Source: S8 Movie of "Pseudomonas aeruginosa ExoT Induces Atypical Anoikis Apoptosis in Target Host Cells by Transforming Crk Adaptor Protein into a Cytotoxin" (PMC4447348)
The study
The authors infect or transfect cultured cells and film them to test how ExoT, which bacteria inject through the type III secretion system (T3SS), affects host cell survival, and whether Crk, a known target of its ADP-ribosyltransferase (ADPRT) domain, has a part in it.

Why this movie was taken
Crk-/- mouse embryonic fibroblasts were transfected on consecutive days with CrkI carrying null mutations in both its SH2 (R38K) and SH3 (W170K) domains, fused to GFP, then infected 24 h after the last transfection at MOI ~10. Green: transfected cells. Red: propidium iodide, which enters dead or dying cells. Three panels, left to right: ΔU (delivers ExoT); ΔU/T(G-A+), labelled Δ/T(G-A+) (ExoT with mutant GAP but working ADPRT domain); pscJ (T3SS mutant, cannot deliver ExoT). Phase images are left out. Live fluorescence, 200× magnification, one image per 15 min; printed clock (read as h:min) 00:00 to 12:15. No scale bar.

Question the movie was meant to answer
Do the green cells take up propidium iodide during infection, when, and does this differ between the three bacterial strains?

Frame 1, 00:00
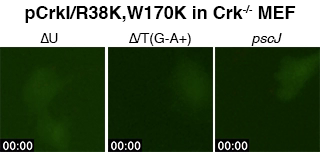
These fibroblasts lack endogenous Crk, so the only Crk protein in the transfected cells is GFP-tagged CrkI that is disabled in both binding domains. Normally CrkI is a bridge: its SH2 domain docks on phosphotyrosines of focal-adhesion proteins such as p130Cas and paxillin, while its SH3 domain recruits exchange-factor partners such as C3G and DOCK180, linking adhesion to Rac and Rap1 activity and to survival. R38K and W170K should break both ends of that bridge.

From other work, ExoT's GAP domain switches off Rho-family GTPases, and its ADPRT domain modifies Crk within the SH2 domain. The experiment asks whether ExoT, or its ADPRT activity alone, can still kill cells whose CrkI cannot bind partners. The pscJ panel shows whether the mutant CrkI or uninjected bacteria are harmful by themselves.

At the start, the transfected cells appear intact: two in ΔU and one in each other panel hold weak, diffuse GFP across broad cell bodies, and the pscJ cell extends a process, suggesting it is adherent and spread. No cell shows clear propidium iodide uptake, so their membranes still exclude the dye. The bacteria themselves are unlabelled, so injection cannot be seen directly.

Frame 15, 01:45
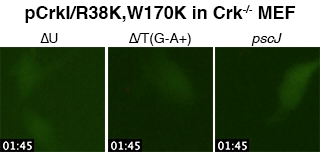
The transfected fibroblasts are still spread and changing shape in all three infections, without any binding-competent CrkI. The pscJ cell shows this best: it stays almost in place, draws in its broad end, then by 01:45 extends a thin process there and becomes spindle-shaped, so its actin and adhesion machinery still works. The Δ/T(G-A+) cell stretches from a broad, rounded outline into an oblique, elongated one. Its steady displacement is not crawling, because a debris speck beside it shifts the same way by nearly the same distance; the field itself is drifting. The two ΔU cells also shift together, the upper one narrowing. Because pscJ cannot inject ExoT, its remodelling is probably ordinary fibroblast behaviour, and the narrowing in ΔU cannot yet be read as loss of Rho-family activity by the GAP domain.

GFP stays diffuse through the cell bodies, and no transfected cell takes up propidium iodide. The faint propidium iodide speck beside the Δ/T(G-A+) cell from 00:30 lies outside it and looks too small for a whole nucleus; it may be cell debris. Injection may be under way, but any toxin delivered has not yet breached a membrane.

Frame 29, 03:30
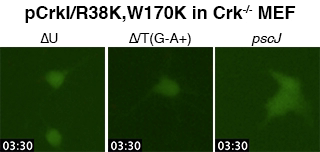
The fibroblasts exposed to ExoT-delivering bacteria are losing their spread shape while their membranes still hold. The Δ/T(G-A+) cell pulls in first, becoming a compact body trailing thin arms by 02:45. Both ΔU cells shrink abruptly between 02:45 and 03:15, and the upper one stays tethered by a fine strand, probably a retraction fibre left at old adhesions. Their GFP brightens as they compact, more likely because the cell body thickens than because expression rises.

The pscJ cell stays broad: it releases its pointed end by 02:30 and has grown a new process by 03:15. Rounding therefore tracks with injection, although cell numbers are tiny. Since the Δ/T(G-A+) toxin lacks GAP activity, its ADPRT domain probably suffices to collapse adhesion or the cytoskeleton, even without binding-competent CrkI, perhaps through other targets.

No transfected cell shows clear propidium iodide uptake, so rounding is not yet death.

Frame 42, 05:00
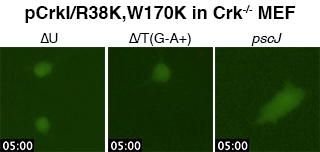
The fibroblasts facing ExoT-delivering bacteria stay rounded without recovering, while the pscJ cell keeps remodelling. In Δ/T(G-A+), the long side arms shorten to faint stubs by 04:30, but a fine strand still runs from the cell's peaked top, so it has lost most of its spread area while keeping at least one anchor. Both ΔU cells remain small and round; the upper one's tether grows fainter but is still there at 05:00. Persistent collapse fits lasting toxin action, though it does not identify the target.

The pscJ cell withdraws its processes between 03:45 and 04:30, then turns as a blunt-ended, elongated body. It covers at least three times the area of each rounded cell, consistent with continued adhesion and a working cytoskeleton.

The two ΔU cells move almost in parallel, and a propidium iodide speck in Δ/T(G-A+) shifts the same way as the cell there, so field drift probably explains this displacement. That faint speck, near the field's edge from 03:45, lies outside the transfected cell. All four transfected cells retain GFP and show no clear propidium iodide uptake.

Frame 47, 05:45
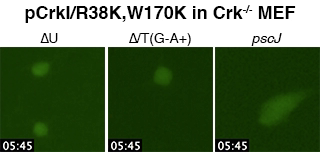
The rounded fibroblasts tighten further without losing membrane integrity, while the uninjected cell repolarises. In Δ/T(G-A+), the cell keeps a peaked top below its strand until 05:30, then becomes nearly circular by 05:45. The peak's loss suggests less pull on that anchor, letting cortical tension shape the cell toward a sphere, but a faint strand still rises from it, so detachment is not complete.

Both ΔU cells stay compact, but the lower one moves slightly away from its neighbour, which shared field drift cannot explain; it may be weakly attached and shifting passively, or retain some motility.

The pscJ cell draws in and blunts its pointed end while its opposite end tapers into a new process from 05:30, so it still couples protrusion to retraction without binding-competent CrkI.

No transfected cell takes up propidium iodide. Two to three hours after rounding, GFP is retained too, so any death programme under way has not yet reached membrane rupture.

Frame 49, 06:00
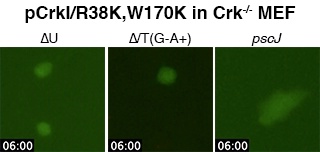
The rounded fibroblasts hold steady, with toxin-exposed cells collapsed but still sealed. In Δ/T(G-A+), the cell stays a compact sphere with diffuse GFP and no propidium iodide in its nucleus. The background there darkens and takes on a faint propidium iodide-channel tint across the whole field, which is an exposure or display change rather than dye entering the cell. The darker field also reveals two dim, round patches away from the tracked cell, far too weak to be stained nuclei; they are probably untransfected neighbours, themselves rounded. A faint stub remains at the tracked cell's top, so its roundness shows lost spreading while a few weak attachments may persist.

Both ΔU cells shift together by about the same small distance, so this step is probably field drift rather than motility. The pscJ cell keeps its broad body and tapered process, consistent with working adhesions without toxin injection. The lag between rounding and membrane failure therefore continues, with no strain yet producing visible death in a transfected cell.

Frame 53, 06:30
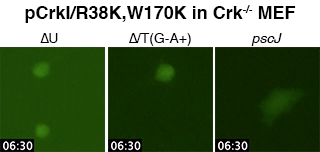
The uninjected fibroblast keeps reshaping while the toxin-exposed cells stay collapsed. By 06:15 the pscJ cell has narrowed its blunt end, and by 06:30 that end is a short, tapered tail, while its opposite side has spread into a broader, angular edge. Tension between separate attachment sites probably gives it these corners, so adhesion and contractility still work together without binding-competent CrkI. Its GFP dims along with the background, so this is an exposure or display change rather than leakage through a damaged membrane.

In Δ/T(G-A+), the cell remains a compact ball, but a fine stub persists at its top and the cell shifts slightly toward it. This supports a residual tether, though field drift could also explain the movement. Both ΔU cells stay small and round, with no sign of respreading.

No transfected cell takes up propidium iodide, so about three hours or more after rounding, membrane failure is still not visible.

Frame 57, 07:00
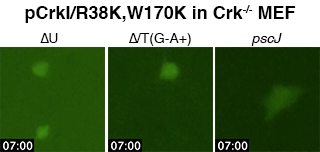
The toxin-exposed fibroblasts turn out to be collapsed but not inert. By 07:00 the Δ/T(G-A+) cell has gone from nearly round to angular, with one flattened side between two corners, and the fine strand still rises from its upper corner. Such corners suggest a contracting cortex pulling against a few remaining anchors, which strengthens the case for residual attachment. Cell and strand shift together, so that movement is more likely drift or passive displacement than crawling.

The ΔU cells also lose their smooth outlines: the lower becomes lozenge-shaped and the upper develops a pointed side. Neither enlarges, so this is not respreading; weak residual adhesion, or early death-related shape change, could explain it.

The pscJ cell remains much broader, drawing its tail to a narrow point behind a wide edge, as a polarised, adherent fibroblast would. All four transfected cells retain GFP and none shows propidium iodide uptake, so membrane failure has still not followed the collapse.

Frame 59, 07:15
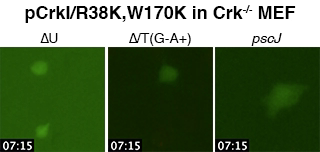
The collapsed fibroblasts still change shape from one frame to the next, so their cortex probably remains mechanically active. In ΔU, the upper cell loses its point and rounds up again, while the lower cell keeps its lozenge shape and draws one corner out into a sharper, longer spike. Two neighbours changing in opposite ways within 15 min, one of them reversing, weakens my suggestion that the angular outlines mark early death. Small shifts in cortical tension, or brief pulling on residual attachments, fit better, although passive rocking is possible.

The Δ/T(G-A+) cell stays compact and angular, and its fine strand is still faintly present. Its GFP dims together with the whole field, which also takes on a faint propidium iodide-channel tint, so this is an exposure or display change and not leakage or dye uptake.

The pscJ cell shortens its tail while its opposite corner extends into a pointed process, as expected of an adherent, polarised fibroblast. No transfected cell shows nuclear propidium iodide, so all four membranes still appear sealed.

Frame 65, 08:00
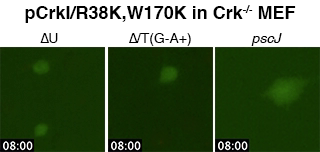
The collapsed fibroblasts still reshape without respreading, and the uninjected cell keeps moving its protrusions around. In ΔU, the lower cell is still spiked at 07:30, then draws the spike back: it broadens into a corner by 07:45 and is almost absorbed into a rounded, slightly angular body by 08:00. The upper cell becomes slightly lobed by 07:45, then smoother. Cortical contraction or release of a weak attachment could explain both. The ΔU cells' dimming at 08:00 matches their background, so it does not indicate GFP leakage.

The Δ/T(G-A+) cell loses its flat-sided outline and becomes rounder, with a blunt point on the side opposite its strand. The strand is faint but still present at 07:45, so the cell may now be held from two sides, by its old anchor and by another weak one.

The pscJ cell withdraws its tail by 07:45, then extends a narrower point from its flank by 08:00, leaving a ragged edge that may be retraction fibres. Its turnover of protrusions continues without binding-competent CrkI.

No transfected cell takes up propidium iodide, more than four and a half hours after the ΔU cells rounded.

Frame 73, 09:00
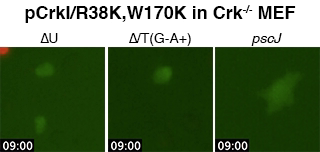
A dye-permeable cell now appears in ΔU, the first strong propidium iodide signal in this movie, but it is not one of the transfected cells being followed. The signal emerges faintly at the field corner at 08:15 and is bright by 08:30, with a rounded edge consistent with a stained nucleus. It shows no visible GFP, so it is probably an untransfected, Crk-deficient neighbour. Both ΔU cells shift inward from that side between these times, so a dead cell may have drifted into view; the death itself cannot be timed.

The collapsed ΔU cells remain sealed and keep deforming: the upper lengthens into an oval, while the lower becomes narrow and notched. They move closer together, which shared drift cannot explain. The Δ/T(G-A+) cell also becomes oval, without respreading.

The pscJ cell lengthens its flank process by 08:15, then shortens it while its body stretches between several corners, as an adherent fibroblast would. It takes up no dye.

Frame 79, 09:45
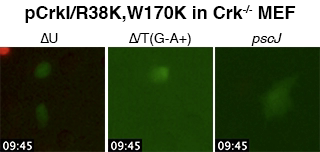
The lower ΔU fibroblast keeps moving toward its neighbour and lengthens along its direction of travel, changing from a notched body into a smooth, tapered one by 09:30. The upper cell and the dye-stained corner cell barely shift, so field drift cannot explain this. Stretching along the path favours weak residual motility, or pulling on an attachment ahead, over passive rolling. It still lacks broad protrusions, so this is at most slight respreading. The upper cell shortens and tilts.

In Δ/T(G-A+), the compact cell develops a dimmer lobe beside a brighter, angular part. The lobe is probably thinner, perhaps a weak protrusion or bleb, since GFP reports thickness as well as concentration.

The pscJ cell withdraws its flank process by 09:15, draws out a long point at one end, then shortens its opposite tail by 09:45, as a cell with working adhesions would.

No transfected cell shows nuclear propidium iodide; the tint across ΔU at 09:45 is field-wide, so it is not uptake. Collapse has now lasted over six hours without visible membrane failure.

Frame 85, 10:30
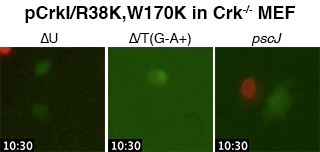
A fibroblast in the pscJ infection loses membrane integrity here, the first such event this movie catches in place. Its site shows at most a faint smudge of propidium iodide through 10:00, then by 10:15 a whole oval nucleus is stained within a dim halo that is probably dye bound to cytoplasmic RNA. By 10:30 the nucleus is slightly smaller and brighter, as dye keeps binding DNA and the chromatin probably begins to shrink. It is neither fragmented nor strongly condensed, but that alone does not identify the death pathway. No GFP was visible there beforehand, so this is probably an untransfected, Crk-deficient neighbour. Because pscJ cannot inject, its death probably reflects background loss or injection-independent bacterial stress.

The transfected pscJ cell stays broad, shortening its long point into a ragged, many-cornered outline. In ΔU, the lower cell shortens and tilts, while the upper narrows. The Δ/T(G-A+) cell keeps its dim lobe. All four transfected cells still exclude propidium iodide.

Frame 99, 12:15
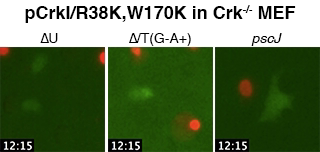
Fibroblasts around the tracked cells are dying, yet no transfected cell becomes dye-permeable by the end, nine hours after the ΔU cells rounded. In Δ/T(G-A+), a small, round, intensely propidium iodide-stained nucleus within a broad, dim halo appears between 12:00 and 12:15. A dim patch, probably an unlabelled cell, already lay there at 12:00, so this neighbour probably lost membrane integrity in place. Its compact nucleus suggests condensed chromatin, perhaps apoptosis with late membrane failure. A second stained cell appears at that field's margin in the same 15 min. These cells and those at the ΔU edge show no GFP, so they are probably untransfected.

The transfected Δ/T(G-A+) cell elongates from 11:30, its GFP concentrated toward one end, while the ΔU cells stay compact. The pscJ cell sharpens into a triangle with a long process, still adherent. The dead pscJ nucleus loses over a quarter of its area after 10:30 while brightening slightly, which supports gradual chromatin shrinkage, though it stays smooth and unfragmented.

Injection thus tracks with collapse but not rupture, consistent with ExoT killing requiring binding-competent Crk. Four cells and no wild-type CrkI comparison in this movie cannot establish this.

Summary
CrkI normally links phosphotyrosine proteins at adhesions, through its SH2 domain, to SH3-bound partners that activate Rac and Rap1. Here the only Crk protein in the transfected fibroblasts has both domains disabled. All four tracked cells begin spread. The Δ/T(G-A+) cell collapses by 02:45 and both ΔU cells between 02:45 and 03:15, probably because injected ExoT disrupts adhesion or the cytoskeleton. Total GFP changes much less than cell area during this collapse, so the cells brighten by thickening. They stay compact for about nine hours, but keep fine tethers for hours and still deform; the lower ΔU cell moves about one and a half cell diameters toward its neighbour by 09:45. The Δ/T(G-A+) cell elongates from 11:30. The pscJ cell keeps protruding and retracting to 12:15, so adhesion and contractility work without binding-competent CrkI. Propidium iodide stains only cells without visible GFP: at the ΔU corner from 08:15–08:30, in pscJ at 10:15, and inside the Δ/T(G-A+) field by 12:15, with further stained cells at the ΔU and Δ/T(G-A+) edges. The four tracked cells keep their membranes sealed and retain GFP; its gradual fading occurs in all panels, pscJ included, amid exposure or display changes.

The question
No tracked transfected cell takes up propidium iodide by 12:15 with any strain, so there is no uptake time to compare. What differs is shape: cells facing either ExoT-delivering strain round up by about 03:15, while the pscJ cell stays spread (compare 00:00, 05:00 and 12:15). The movie answers the question clearly for these four cells but only partly for the populations, since permeable cells could once have been transfected and lost GFP on rupture. The companion movies give the missing comparison. With wild-type CrkI (S6), two green ΔU cells stain at about 06:00 and 08:30 and a green ΔU/T(G-A+) cell by 07:00, while pscJ cells stay green. With GFP alone (S5), ExoT-exposed cells round by about 02:45–04:45 yet stay sealed past 14:30. The double mutant therefore behaves like no Crk at all. Injection is not directly visible, numbers are tiny, and later death cannot be excluded.

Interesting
1. Collapse is separable from rupture. The Δ/T(G-A+) cell rounds without GAP activity or binding-competent CrkI, and GFP-only cells round too (S5), so ADPRT may act on other targets. CrkL and actin are candidates, since ExoT modifies both in vitro and actin modification impairs its polymerization (PMC9787417). Effects of the injection machinery itself are not excluded, because pscJ lacks that as well. Confidence is low for the target, moderate for the separation. Test with a catalytically dead ExoT, CrkL knockdown, and caspase and ATP reporters in many cells.

2. Losing Crk function may differ from having a half-disabled Crk. Without infection (S7), CrkI with only SH2 disabled kills Crk-/- cells, while the double mutant does not. One reading is that SH2 damage, by mutation or by ExoT, leaves a harmful protein that needs its SH3 domain. ExoT's GAP domain separately causes mitochondrial apoptosis in other work (PMC6145893), so survival of the two ΔU cells is notable but may only mean slower death. Confidence is moderate for the first point, low for the second. Test with W170K alone, and with SH2 mutants that cannot be ADP-ribosylated.

3. Cells without visible GFP die in all three infections, and at 12:15 the stained nucleus in Δ/T(G-A+) is round and about half the area of the oval one in pscJ, which itself shrinks after staining. Background or injection-independent death may coexist with a different, toxin-linked route; because these neighbours probably lack Crk, such a route need not use it. Confidence is low. Test with uninfected controls, phase imaging, annexin V and caspase-3 staining, and caspase inhibitors.

